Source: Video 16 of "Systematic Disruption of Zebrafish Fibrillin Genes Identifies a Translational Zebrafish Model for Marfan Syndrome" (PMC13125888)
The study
The authors disrupt the three zebrafish fibrillin genes (extracellular matrix proteins) with CRISPR/Cas9 and examine the cardiovascular system and, in embryos, gene expression and immune cells.

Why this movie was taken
It follows up RNA sequencing and fixed neutrophil staining with live imaging. The embryo is a Tg(mpx:GFP) F0 crispant, meaning it was injected with Cas9 protein and fbn3 guide RNA and imaged in the same generation. Neutrophils are green. Single panel: tail region, tip of the tail to the right. A z-stack was taken every 30 s for 2 h (about 241 distinct frames; many frames in the file are repeats). No clock or scale bar is visible. Matching movies show control embryos.

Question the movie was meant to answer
Where are neutrophils in the tail of an fbn3 crispant, how many are there, and how do they behave over time?

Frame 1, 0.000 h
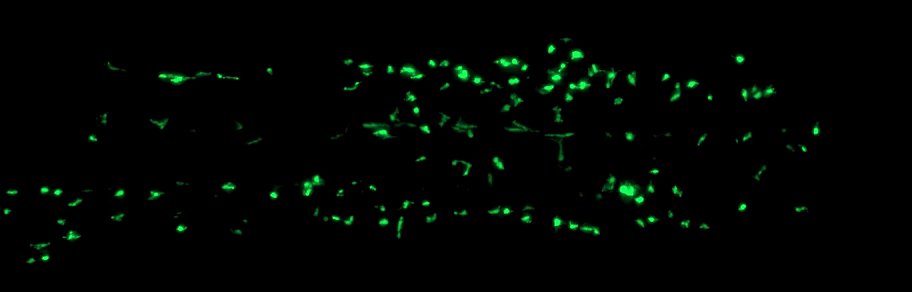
The movie follows neutrophils in the tail of an embryo probably 3 days old, where the mpx promoter drives GFP in these cells. At this age neutrophils normally gather mainly in the caudal haematopoietic tissue, a ventral niche around the caudal vein where they mature and are held partly by CXCL12–CXCR4 signalling (loss of CXCR4 signalling releases them; PMC6684839). Some patrol elsewhere, and damage or inflammatory cues draw more out, crawling on actin-driven protrusions. The crispant lacks some or most fibrillin-3, a matrix protein. In other systems fibrillin microfibrils give tissue mechanical support and hold latent TGF-β, so losing them could stress the tissue or alter signals to immune cells.

At the start, about 120 separate GFP-positive bodies, more cells once clumps are counted, are spread far beyond a single ventral niche: in bands along both margins of the trunk, in a sparser row along the midline and in the fin. In the two matching movies that are probably controls, only about 50 and 75 cells show, roughly nine in ten of them in the ventral band. The excess here therefore lies mostly outside the niche, though those movies are unlabelled and each is one embryo. Many cells near the margins are compact, whereas several midline cells are drawn out lengthwise and one stands at right angles to them, probably squeezed along the muscle septa. Dimmer cells may be deeper, or weakly mpx-positive macrophages. Bright clumps may be overlapping cells in projection.

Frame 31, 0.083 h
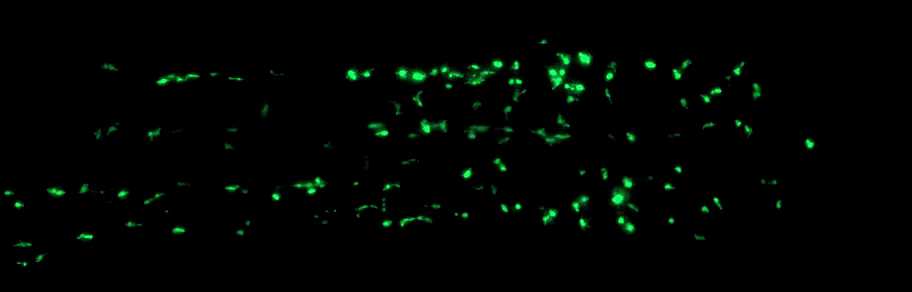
Many neutrophils are actively crawling, not just lodged in the tissue: within about five minutes, cells toward the tail tip and along both margins change shape and neighbours, while a compact midline cell stays put, so whole-embryo drift is not the cause. The midline cell that stood at right angles pulls in its long process within the first half of the interval and lies lengthwise instead. That probably reflects rear retraction by actomyosin, and a turn from a vertical muscle septum onto the horizontal one, which fits the earlier idea of confinement.

The bright ventral clump is several cells, as suspected: neighbours join it, it stretches into an arc, then the cells partly separate around one bright body. This looks like a brief encounter, not a lasting swarm. The short row on the ventral margin also breaks up. Cells further toward the trunk move less, perhaps because they are more adherent or less stimulated. No shared destination is evident, so the motion resembles local patrolling more than recruitment to a single wound.

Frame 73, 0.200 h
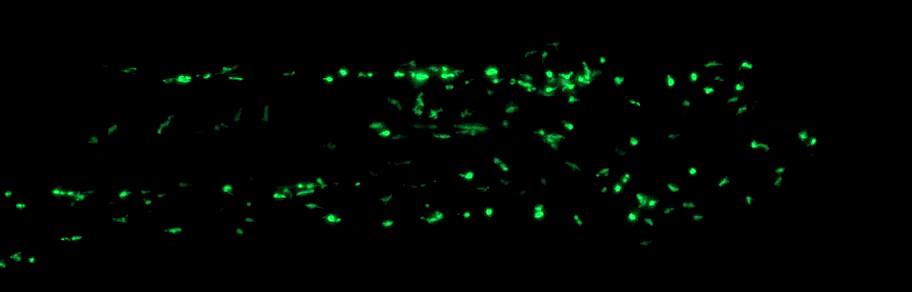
Neutrophils in the tail half keep regrouping, and the crowds they form last only minutes. The ventral gathering loses its bright core within about two minutes, and its cells end up scattered, which strengthens the reading of a brief encounter. On the dorsal margin, compact cells draw out first and then spread over the last two or three minutes into a branched, touching chain. The cells are probably switching from rounded to protrusive crawling; neutrophil swarms elsewhere are sustained by LTB4, but here nothing yet converges on a stable centre.

Along the midline, the V-shaped group hardly moves, while a neighbour withdraws its thin process and rounds up. Further toward the trunk, several dim cells lengthen upright or obliquely with little displacement, fitting the guess that they lie along vertical muscle septa. So these cells are restrained in position but not inactive. A second cell arrives beside the one near the tail tip, too few to indicate recruitment there.

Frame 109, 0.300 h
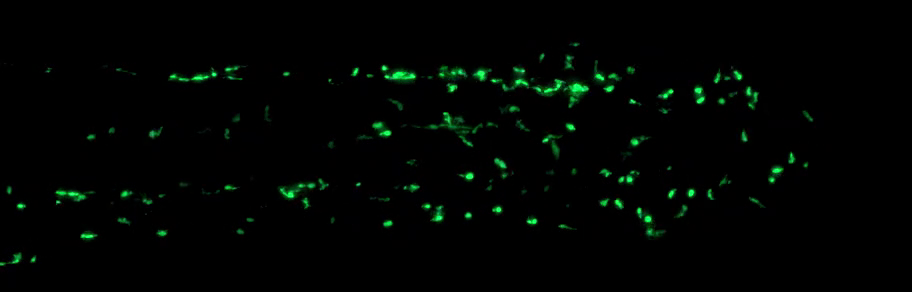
Neutrophils are trafficking between the dorsal margin and the midline in both directions, so these are connected territories rather than separate pools. Midway along the tail, two cells in an upright column separate. One reaches the dorsal margin group by about 0.233 h, while the other crosses obliquely and rounds up just beneath it. Meanwhile a third cell drops onto the midline and lodges there, still partly upright. Dim cells along the midline form a longer, thinner file, and one just ventral to it swings oblique. Crawling along the horizontal septum and branching onto vertical septa would explain these paths, strengthening the confinement idea, though no muscle is labelled.

At the tail tip, neighbours join the pair into a clump of about three by 0.258 h; it slides along the fin edge toward the ventral side and strings out again by 0.292 h. Near the ventral fin base, cells pack into a short oblique column from about 0.275 h. These are moving, brief gatherings rather than gatherings at a fixed wound.

On the dorsal margin, a bright clump within the chain now holds its position for about four minutes. That qualifies the earlier view that nothing had a stable centre, but neighbours show no general convergence, so a swarm remains unproven.

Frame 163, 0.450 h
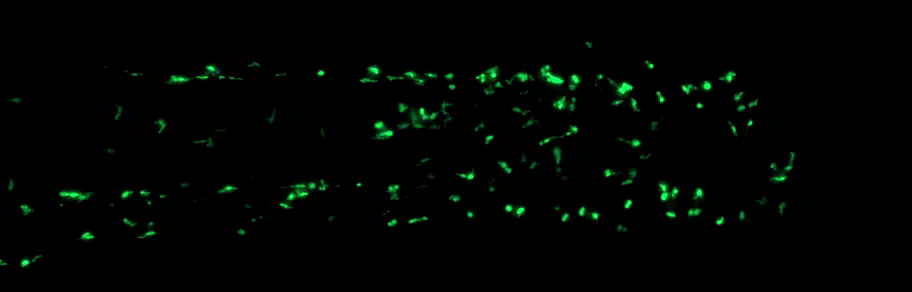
Neutrophil gatherings keep forming and dissolving, and the steadier dorsal clump noted last time was no exception. It resolves into two rounded bodies, then breaks into thin, branched cells by 0.350 h, which weakens the case for a swarm there. Drawn-out cells nearer the tail tip then meet along the dorsal margin and form a new bright cluster by 0.450 h. A ventral cluster assembles around 0.375–0.400 h and is already loosening into separate cells by the end. Such brief contacts suggest short-range cues or shared tissue tracks rather than one lasting attractant source.

A rounded cell near the midline withdraws its tailward process by about 0.400 h, then extends another toward the trunk while its body stays put. It has probably moved its protrusive actin to the opposite side, probing without committing to migration. The long, thin midline file shortens into a broader bunch, so that stretched arrangement was temporary. A dim spindle-shaped cell beside these active neighbours stays fixed, possibly a macrophage or a tightly confined neutrophil. The trunk-side bands change least.

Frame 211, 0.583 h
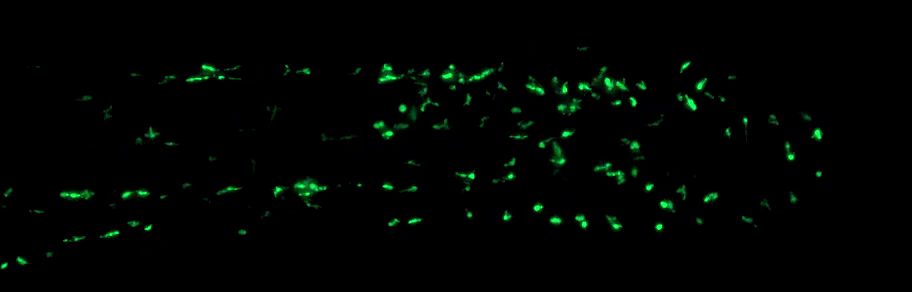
Neutrophils keep exchanging partners, now including trunk-side cells I had called least active. On the ventral band there, cells lying in an oblique file draw together into a compact clump by about 0.54 h, which holds to the end. That could be a brief encounter or an early swarm; two or three minutes cannot separate them.

One dim, spindle-shaped trunk neutrophil does something different. Between the dorsal margin and the midline it crawls tailward in a nearly straight line, covering close to one rounded-cell diameter a minute without turning back. That is steady directed migration, probably along a tissue track, beside neighbours that mostly probe in place.

On the dorsal margin, one cluster rounds up by 0.494 h, then sheds thin, branched cells and disperses; its neighbour stays compact until then and loosens more slowly. The midline group at the trunk end of the tail half also thins late, leaving cells between it and the dorsal margin.

The dim spindle cell near the fin base remains in place while a brighter neutrophil crawls to its ventral end and stops across it by about 0.55 h. The contact may be cell–cell sensing, or merely a shared tissue track.

Near the tip, cells touch briefly around 0.467 h, then spread farther around the fin margin, from roughly four or five to seven, which suggests patrolling rather than recruitment to one wound.

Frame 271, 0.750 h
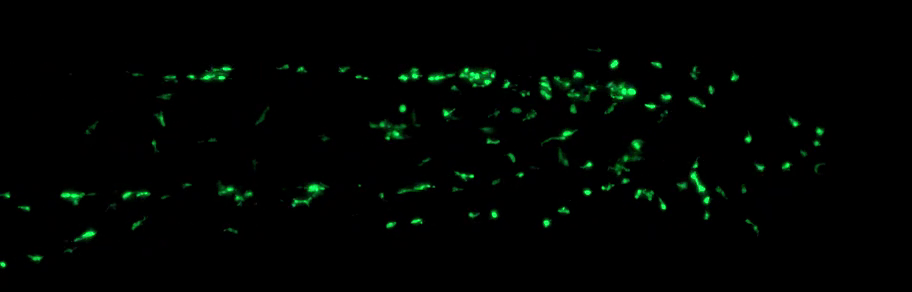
Neutrophils keep assembling and disbanding within minutes, and at the tail tip they now do so more tightly than before. Cells spread around the fin there gather into a dense clump by about 0.694 h, then separate again by 0.717 h. Just trunkward of the fin, on the ventral side, another group crowds together between about 0.667 and 0.722 h, then strings out into drawn-out cells by 0.750 h. Short-lived local signals, perhaps LTB4 relayed between neighbours, could produce such transient swarms; chance meetings on shared paths remain possible.

At the dorsal fin base, neutrophils arrange themselves around a dim centre by 0.683 h, and a second ring forms trunkward of it by 0.733 h. In wounded zebrafish, swarms can build round a single rounded, dying neutrophil (PMC8298094); whether anything lies at these centres cannot be seen here.

The neutrophil lying across the dim spindle cell leaves by 0.700 h, so that contact lasted under ten minutes. The trunk-side ventral clump loosens, then draws in again. Near the midline, a rounded cell keeps its place while its process switches from trunkward to tailward, another sign of probing without migration, and cells just ventral to it bunch up, then thin and branch. In the trunk, the dim migrating cell continues tailward, and a branched cell there draws out upright, again fitting confinement along a septum.

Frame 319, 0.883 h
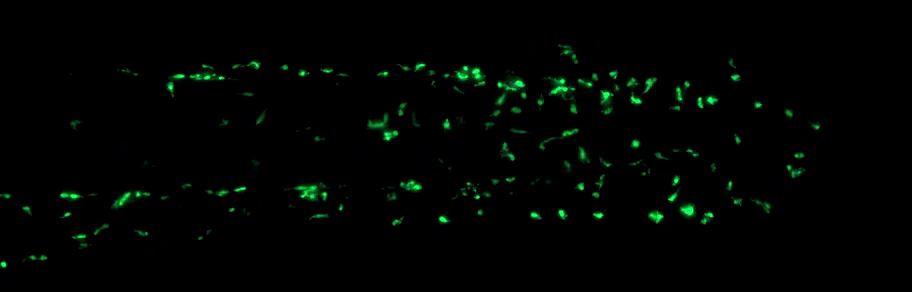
Ventral neutrophils near the tail fin come together again. The drawn-out chain contracts into one bright clump by about 0.794 h, edges ventrally, then splits from about 0.861 h into large, rounded cells or small clumps along the fin margin. This gathering lasts only about four minutes as one mass, so it resembles a transient cluster that moves as it loosens rather than a swarm fixed on a wound. Cells probably relay short-range signals or follow the same tissue edge; the movie cannot tell which.

Dorsal clusters also break up: two rounded cells leave one trunkward by 0.817 h, while its tailward neighbour spreads into separate, elongated cells.

One neutrophil crawls from the ventral side to the midline by 0.817 h, then lengthens along it, consistent with turning onto the horizontal septum. The rounded midline cell beside its path briefly shows a ventral process but keeps its place, while the dim branched cells beneath thin and scatter. The trunk-side V-shaped group persists, so cells there are less mobile or more strongly held.

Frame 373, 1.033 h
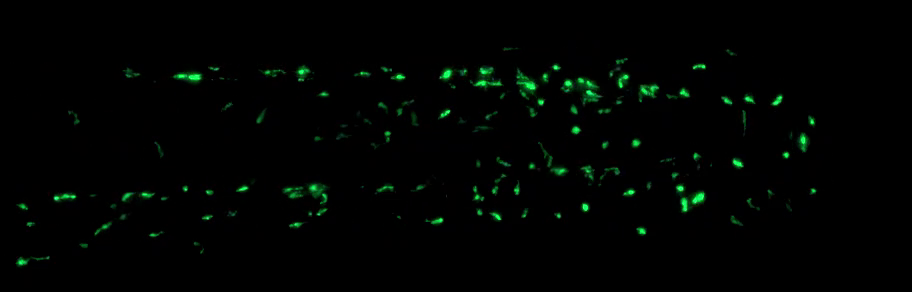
The V-shaped midline group, which I read as strongly held, now disperses. It thins by 0.958 h, breaks into dim pieces by 0.983 h, and leaves scattered, drawn-out cells. GFP signal along the trunk midline has fallen to about half its starting level by 1.0 h, while the trunk's ventral band keeps most of its own, so bleaching alone is unlikely and cells are probably leaving the midline or moving deeper. Those neutrophils were paused rather than trapped. The dim cell crawling tailward between dorsal margin and midline has by now kept its direction for half an hour, crossing about a third of the imaged length.

Nearer the fin base, a bright midline body and a thin partner trunkward of it, in touch for most of the movie so far, come apart at about 0.950 h. The partner bends away ventrally and becomes a thin, oblique cell, while the bright body stays and rounds up by 0.983 h. They were probably two neutrophils in contact, not one retracting its rear. The nearby rounded cell keeps its place while branched cells just ventral to it change shape.

On the ventral side near the fin, separated cells regroup around 0.958 h, spread into a row by 0.983 h, then lie in two bright, adjacent bodies by 1.033 h. This repeated return to roughly one area hints at a local cue or preferred tissue edge, though no cluster lasts.

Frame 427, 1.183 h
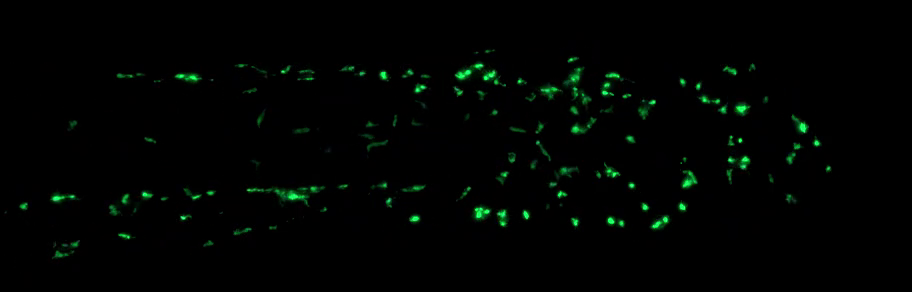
Neutrophils move into the tail fin in numbers. Along the dorsal fin base several cells crawl tailward one after another, and between about 1.117 and 1.175 h GFP signal in the fin roughly doubles while the dorsal fin base loses about as much; fin cells rise from about fifteen at 1.100 h to nineteen by 1.167 h. This is the clearest shared direction so far. It could reflect a tailward cue or cells released together from the dorsal clusters, and no wound is visible.

Inside the fin, a long upright cell shortens by 1.058 h and a compact body lies near its ventral end by 1.083 h, probably one cell retracting its rear. The bright rounded cell beneath flattens into a dim, branched form, so brightness partly tracks cell shape. From about 1.133 h a small group gathers deeper in the fin and shifts trunkward, while a dorsal fin cluster forms from the arriving cells by 1.158 h and partly separates by 1.183 h. Again, no centre lasts.

The paired ventral clump merges by 1.058 h, splits into an upright column, regroups, then mostly disperses, weakening the case for a fixed cue. The trunk-side ventral cluster holds until 1.158 h, then abruptly strings out, perhaps along a caudal vessel. At the trunk end, a cell with a long tailward process moves tailward, so that process was probably its leading edge.

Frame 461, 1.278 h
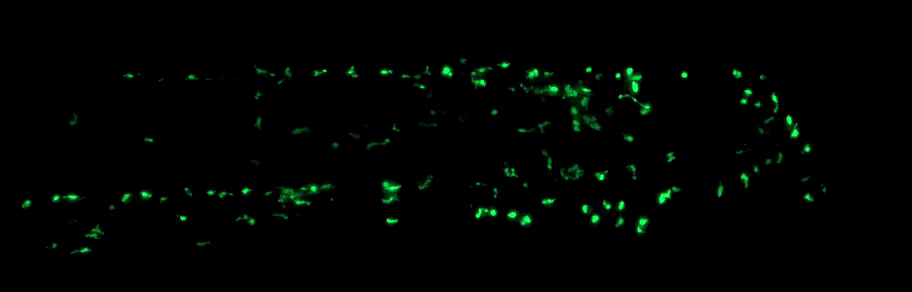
Neutrophils deep in the tail fin move out toward its edge. The small interior group bunches ventrally by about 1.214 h, then its cells string out tailward, and by 1.278 h most fin cells line the margin in an arc, leaving the interior sparse. Because they spread along the edge instead of converging, a tissue track or diffuse edge cue fits better than one wound.

At the dorsal fin base, neutrophils line up in an upright column that runs without a gap from the dorsal margin down to the midline by about 1.225 h and branches apart at its foot by the end. A column this straight fits cells stacked along a vertical muscle septum. Just tailward, a rounded dorsal neutrophil draws out into a thin strand that reaches a dim, broad cell by about 1.217 h. Probably its front crawled ahead faster than its rear could detach. The dim partner barely shifts and could be a macrophage. Ventral to the midline, a branched body separates into two drawn-out cells by 1.261 h, and one then rounds up; it was probably two touching neutrophils, not a division.

The compact midline cell between them stays put. On the trunk-side ventral band, cells stack into an upright column by about 1.247 h that persists, while the bright dorsal clump near the trunk end thins and fades.

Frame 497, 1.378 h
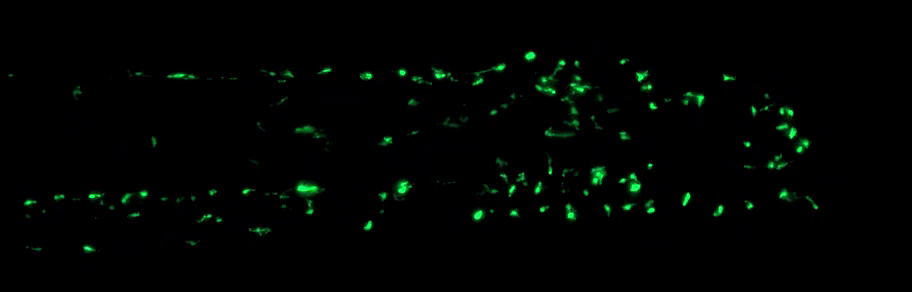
Neutrophils keep clustering and dispersing, now in several places out of step. Near the fin base, ventral cells converge into a bright clump by 1.344 h that starts loosening by 1.378 h, while dim, branched neighbours trunkward of it contract into a brighter group. A dorsal clump holds from about 1.294 to 1.344 h, linked by a strand of cells to the upright column beneath it, before releasing thin, elongated cells; the lower part of the column remains. On the trunk-side ventral band, a drawn-out group condenses by 1.344 h and holds. This asynchrony favours short-range, self-limiting signals or chance contacts over one tissue-wide cue.

The long strand draws in and, with its dim, broad partner, forms one compact body by 1.378 h. The partner was visible as a separate shape before the strand reached it, so two neutrophils in contact or overlap are at least as likely as one cell retracting its tail, and a weakly labelled macrophage is not excluded. The nearby midline cell widens but stays put, while a long, thin cell stretches out trunkward of it.

The upright ventral column on the trunk side loosens by about 1.328 h and packs together again by 1.375 h. Cells also string along both margins between fin base and fin, so the fin arc is not a separate pool.

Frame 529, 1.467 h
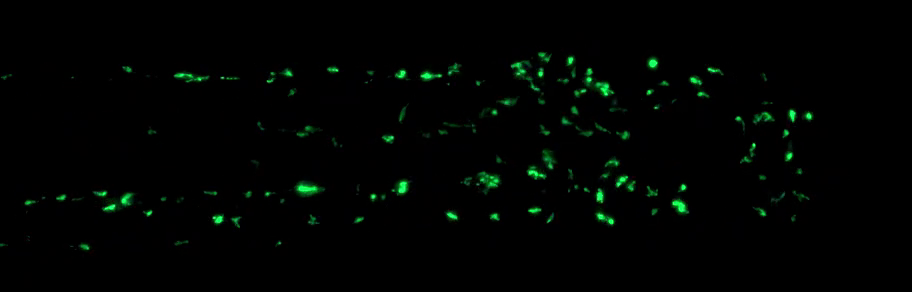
Neutrophils in the fin leave the edge again: their marginal arc breaks up, several bunch toward the ventral interior by about 1.422 h, and that group scatters from 1.436 h, leaving cells both inside the fin and along its edge. The edge is therefore a temporary route, which weakens the case for a diffuse edge cue.

Near the fin base, a ventral clump unrolls into drawn-out cells lying in an arc by 1.408 h; one stays curved in place while the others move off. A neighbouring clump also separates, yet by 1.453 h new groups have formed on the ventral margin beside the fin and among the branched cells further trunkward. Cells are again changing partners, not building one swarm.

The stationary midline cell stays compact until 1.436 h, then extends a short trunkward process, probably more probing. Trunkward, a dim cell between midline and dorsal margin becomes upright by about 1.422 h, fitting a vertical septum. The two bright trunk-side ventral bodies persist, so some adhesions or pauses outlast these encounters.

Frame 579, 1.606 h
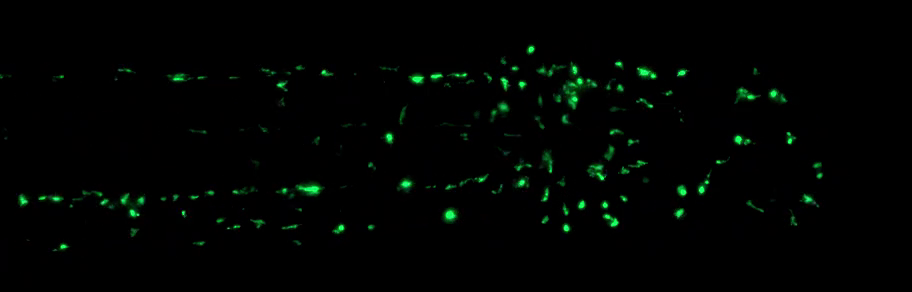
Neutrophils near the dorsal fin base build one of the broader gatherings so far, and this one moves inward instead of staying at the margin. Its cells stretch into parallel strands at 1.514 h, contract into a clump by 1.536 h, then extend ventrally until the clump meets a dim, stationary neighbour. By 1.606 h it is loosening around two bright bodies. Contact may pass on a short-range cue such as LTB4, but four minutes still falls short of a demonstrated swarm.

Along the midline, drawn-out cells crawl up to the long-stationary compact cell and touch it by 1.492 h. The chain bunches into an arch; a small bright cell appears just ventral to it by 1.517 h, and when the arch splits one cell leaves ventrally. Which survivor is the original cannot be told, so its long record of staying put ends here. A comma-shaped neighbour stays and withdraws its thin process.

On the ventral margin, one rounded cell crawls trunkward to a motionless one, touching it by 1.583 h; at 1.606 h they appear as a single large body. Close contact or overlap in depth is likelier than fusion, though engulfment cannot be excluded. The trunk-end ventral clump disperses, but two bright bodies farther along that band persist. Cells string obliquely between the fin and its ventral base, further linking those territories.

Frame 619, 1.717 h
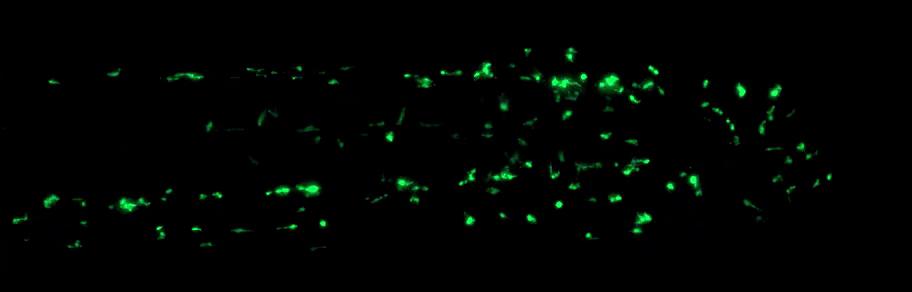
Neutrophils near the dorsal fin base re-form their gathering, so the loosening I noted at 1.606 h was not its end. The group draws back dorsally from the dim, stationary neighbour, spreads by 1.661 h, then packs into a bright core by 1.697 h. A second clump condenses just tailward and is bright by 1.717 h. At roughly ten minutes, this is one of the longest-lasting dorsal gatherings, making relayed LTB4 signalling more plausible. Yet it changes shape and shifts, and cells elsewhere do not stream in.

The large ventral body elongates by 1.642 h and separates into a short row of cells by 1.661 h, so it was probably neutrophils in contact or overlap, not fusion or engulfment.

Fin cells first line the margin, then spread inward, forming an oblique file by 1.717 h, which again makes the edge a temporary route. Near the fin base, a ventral clump unravels into thin strands. The compact midline cell and brightest trunk-side ventral body stay put, while another ventral clump condenses nearer the trunk.

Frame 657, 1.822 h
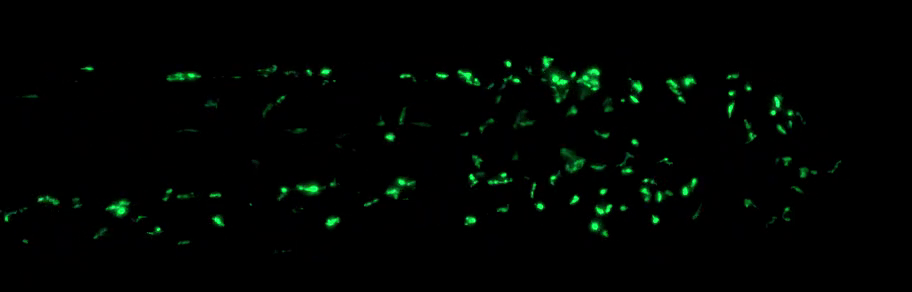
Neutrophils at the dorsal fin base keep their gathering going by merging its two clumps. The tailward clump packs tightly until 1.753 h, then opens, and its cells shift trunkward to join the neighbouring group by about 1.786 h. The gathering has now lasted some fifteen minutes, which makes relayed signalling such as LTB4 more plausible. Still, its cells come mostly from next door, so recruitment from a distance is not shown.

Ventral to the midline, a neutrophil moves dorsally into a dim, flat strand. Together they form a broad, branched body that stands upright by 1.786 h, sheds a thin tailward piece and dims by 1.822 h. This is probably brief contact between several cells; a macrophage partner is possible. A nearby group contracts, then divides into rounded cells and a dim, branched one. Farther ventrally, a fin-base cluster forms by 1.806 h and is already loosening at 1.822 h.

Fin cells abandon their oblique file, and several draw together near the dorsal fin margin by about 1.775 h, opening into a looser group by 1.792 h while the rest spread through the fin. The compact midline cell and the brightest trunk-side ventral body remain.

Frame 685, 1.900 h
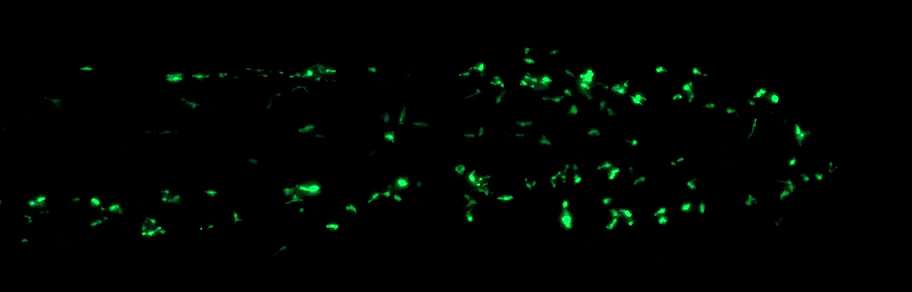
Neutrophils at the dorsal fin base begin to disband their long-lived gathering: its trunkward part spreads into a loose row by about 1.875 h, while one bright core stays tailward. After some twenty minutes it is loosening rather than growing. At zebrafish fin wounds, clusters that form and dissolve within an hour are distinguished from persistent swarms, which go on growing for at least an hour (PMC8298094); this one so far resembles the transient kind. Relayed LTB4 remains plausible, but no visible wound has held the cells.

On the ventral fin margin, two separate neutrophils crawl toward each other, touch by 1.875 h and look like one large, bright body from 1.886 h, probably in close contact, as an earlier large body there later separated. Next to them, paired cells stretch into a column and regroup, then loosen again.

The broad, branched body ventral to the midline breaks into dim pieces and a bright, compact cell, which favours several neutrophils in contact over a single macrophage. Above it, the compact midline cell puts out a thin trunkward process by 1.886 h, probably still probing.

Fin cells line the margin again, reusing that route. Trunkward, one ventral clump splits while the brightest body persists.

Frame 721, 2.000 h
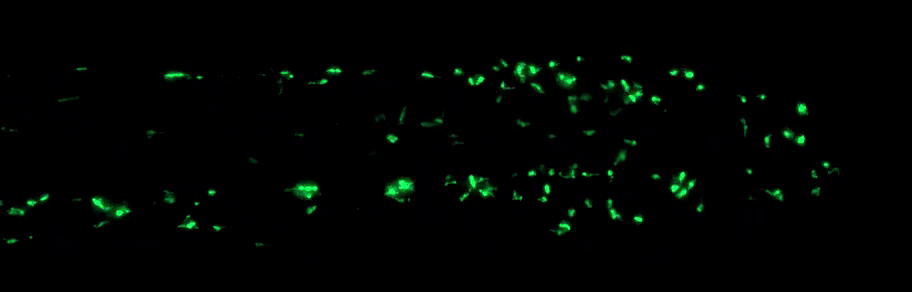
Neutrophils are still clustering and dispersing at the end of two hours. The long-lived dorsal fin-base core shrinks to a few loose cells by 1.942 h, yet cells at that place round up into a compact clump by 1.967 h that holds to the end, so the site is used again rather than abandoned. Tailward neighbours stretch into an oblique strand, contract into a clump by 1.967 h, then loosen. The large ventral body separates into a column by 1.933 h and scatters, confirming cell contact. Ventrally near the fin, rounded cells converge into a rosette from about 1.967 h. On the trunk side, ventral cells pack into several broad clusters, and that band reaches its brightest of the movie, while the trunk midline has lost about 60% of its starting signal.

Ventral to the midline, a dim cell pulls out of a bright group, moves dorsally and stops as a teardrop beneath the compact midline cell; it could be a macrophage. The compact cell withdraws its trunkward process and re-extends it, still probing.

Overall, neutrophils occupy both margins, midline and fin, actively regrouping, with short-range relayed signals a probable contributor. In the probable 3-day control, neutrophils stay almost entirely ventral and hardly move, so loss of fibrillin-3 probably underlies the spread and mobility here, but one embryo of each cannot establish it.

